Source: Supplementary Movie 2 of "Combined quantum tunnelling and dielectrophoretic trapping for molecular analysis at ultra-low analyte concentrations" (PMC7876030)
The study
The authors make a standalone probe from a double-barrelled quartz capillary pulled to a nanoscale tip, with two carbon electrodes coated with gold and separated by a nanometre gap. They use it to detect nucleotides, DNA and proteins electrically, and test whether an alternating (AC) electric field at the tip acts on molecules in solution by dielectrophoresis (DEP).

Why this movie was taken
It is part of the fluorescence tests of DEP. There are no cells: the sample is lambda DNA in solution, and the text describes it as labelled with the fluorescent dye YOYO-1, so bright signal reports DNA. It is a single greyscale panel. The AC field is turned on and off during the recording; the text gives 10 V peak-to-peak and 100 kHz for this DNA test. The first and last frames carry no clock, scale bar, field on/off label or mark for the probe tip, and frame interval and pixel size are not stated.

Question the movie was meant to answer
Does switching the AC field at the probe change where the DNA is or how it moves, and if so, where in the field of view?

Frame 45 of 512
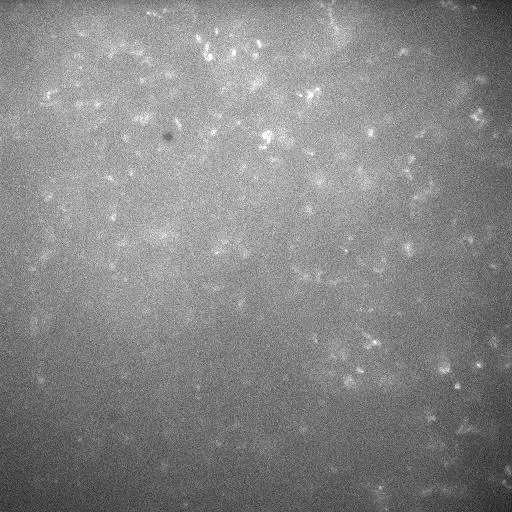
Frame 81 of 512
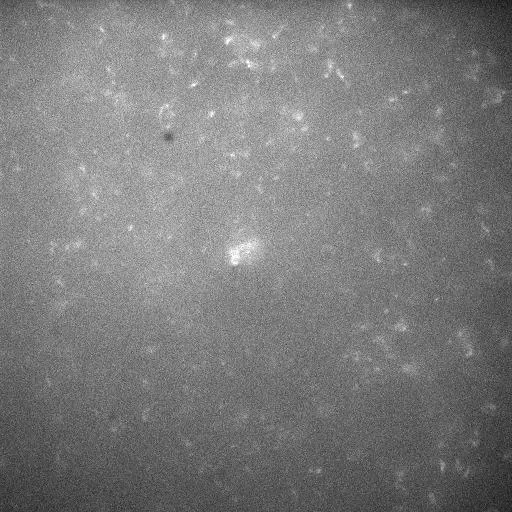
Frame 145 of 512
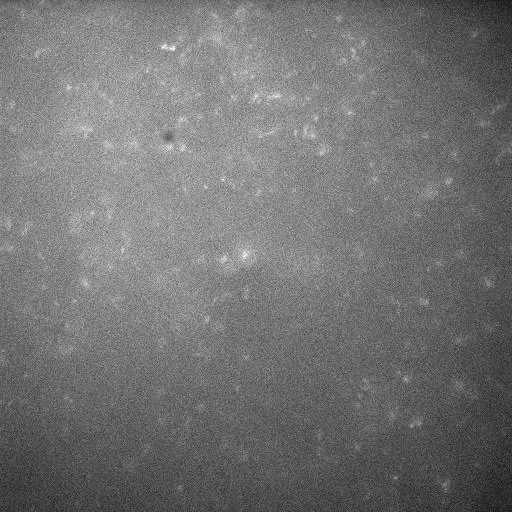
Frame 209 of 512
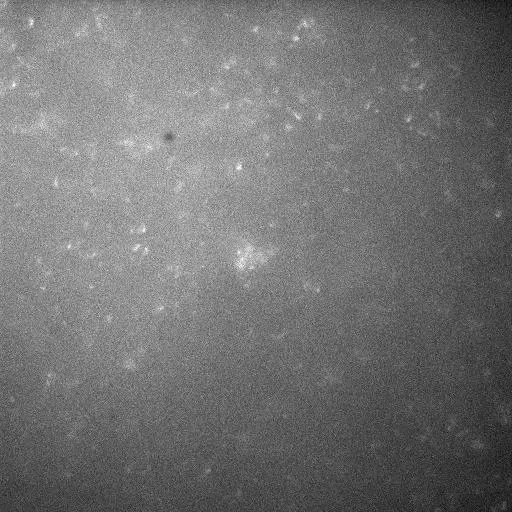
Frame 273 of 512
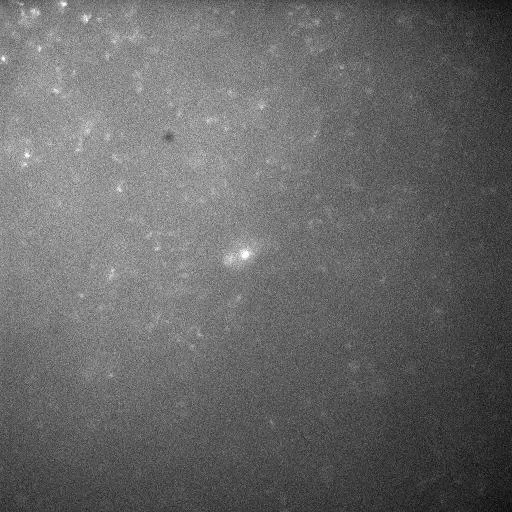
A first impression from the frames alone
Turning the trap back on first ejects much of the DNA it had collected. The granular patch present at 132 is mostly gone by 145, and the patch at 219 is nearly gone at 234; a compact core then grows at the same point (161, 248). The notes put the losses at about two-thirds and nearly half, within a few images. Inference: the holding zone is much smaller than the relaxed DNA cloud, so DNA that has spread beyond it is exposed to the stream before DEP can recapture it. Pulsed operation would then flush the catch instead of adding to it, which matters for a sensing probe.

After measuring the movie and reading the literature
Restarting the DNA trap first sheds its catch
In 2 of 2 restarts in one recording, switching the electric trap back on cut the DNA glow at the probe tip by about half within a few images; part is a reversible dimming tied to the field, DNA could be followed being carried off in light counts at only one restart, and the longer pulse won back more than was lost.

Limits first. This is one recording with two usable restarts. Whether loss depends on off time cannot be tested (70 and 64 frames). Displaced DNA could be balanced against the loss at only one restart. The cause of the stream and of a reversible dimming is untested.

The movie shows fluorescent lambda DNA gathering at an electric probe tip. The first reader claimed that switching the field back on ejects much of the catch. The loss itself is real at 2 of 2 restarts. Excess light within 45 px falls 52% at image 135 and 48% at image 233. These hold the two largest one-image drops in the movie; eight blank sites show nothing comparable. There is no jolt, cut or sharpness step. Near-tip flow jumps from about 0-1 to 3-4 px per image in the first image of each restart.

Is the lost light DNA carried away? At the first restart, yes in good part: the downstream sector gains 16.6k counts, above the null maximum of 11.7k taken over 12 directions, while the core loses about 24-26k. At the second, a lobe and tracks are visible, but no direction gains more than the null. Loss rises with distance from the tip, from 12-29% in the inner 8 px to about 65% beyond 30 px, as a small holding zone would give.

A second effect was missed. At 3 of 3 OFF switches the patch brightens 23-26% in about one image, and the background falls at 3 of 3 ONs. Part of the loss is therefore reversible dimming; heating, quenching near metal or a small focus shift are all open. Allowing for it leaves about 40% and 33% loss, an inference.

The proposed reason, DNA spreading while off, is weak: patch radius barely changed over frames 65-133. The claim that pulsing flushes the catch fails as a rule: between OFF periods the 34-frame pulse lost 13-21%, the 108-frame pulse gained 36-49%.

The paper's text describes only gain when on and diffusion when off. Supplementary Fig. 22 shows this field: its 'OFF' panel already holds a patch and the next 'ON' panel a compact core, matching frames either side of the second restart by eye. It does not report or plot the loss.

The nearest paper opened, PMC4729827, reports that flow aids delivery and that repeated cycles compound capture. Eight searches found no restart loss. Flow competing with dielectrophoresis is well known, so this is a modest new case of a known kind. A fixed dye standard near the tip and varied off times would separate dimming from transport.

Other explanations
1) Field-linked brightness change only (local heating of YOYO-1, quenching near metal, or a small tip or focus shift). For: opposite steps at 3 of 3 OFFs and background steps at 3 of 3 ONs; no downstream gain at onset 3. Against: the ON drop (37-43%) exceeds the reciprocal of the OFF rise (about 20%); at onset 2 it goes on to 141; lobes leave; light appears downstream at onset 2. As sole cause 0.1 at onset 2, 0.25 at onset 3; as contributor 0.85. Distant single spots show no consistent step, but noise of about 10% cannot exclude the 2% seen in the far background.
2) Inward compaction. For: a compact core appears later. Against: the inner 8 px dims too, and total R45 halves almost without saturation. 0.03.
3) Defocus or mechanical jolt. For: the lobe is blurred. Against: no sharpness step; coincides with flow onset. As sole cause 0.03; DNA leaving focus as part of transport is likely and could explain onset 3's missing light (untested).
4) Bleaching or splice. Against: one-image steps, opposite at OFF, no cut. <0.01.

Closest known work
PMC4729827 (opened): nearest; YOYO-1-labelled 10 kbp DNA at an AC nanopipette. Same: DNA gathers at the tip while ON, electrothermal flow coexists with DEP, tip intensity can fall during trapping (they suggest bleaching). Differs: there flow is said to HELP capture, and repeated trapping cycles COMPOUND capture, against the first reader's pulsing inference; no loss at switch-on in the passages read (its supplement was not available). Left as new: the loss at restart, and the opposite brightness steps at ON and OFF. Not opened, abstracts only: PMC5034756 (pulsed positive DEP of nanoparticles), PMC5709377 (graphene-edge DEP tweezers), PMC8581963 and PMC12412179 (AC electro-osmotic flows). Eight searches, openly licensed titles and abstracts only, found no report of a restart loss.

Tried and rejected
'Two-thirds lost': measured 52% (R45), 50% (R30) at onset 2. Ejection as the whole drop: rejected because of OFF brightening. Downstream gain at onset 3: looked for in 12 directions and five lags, none above null. My first sector test used a direction picked by eye; repeated over all directions with a null of the maximum, onset 2 still passes. Field-median flow speed showed no clear switch timing; the near-tip band does. Distant-spot dimming: too noisy. A fixed minimum pulse length: the two onsets disagree. Off-time dependence: not testable. 'Pulsing flushes rather than adds': 1 pulse net loss, 1 pulse net gain.

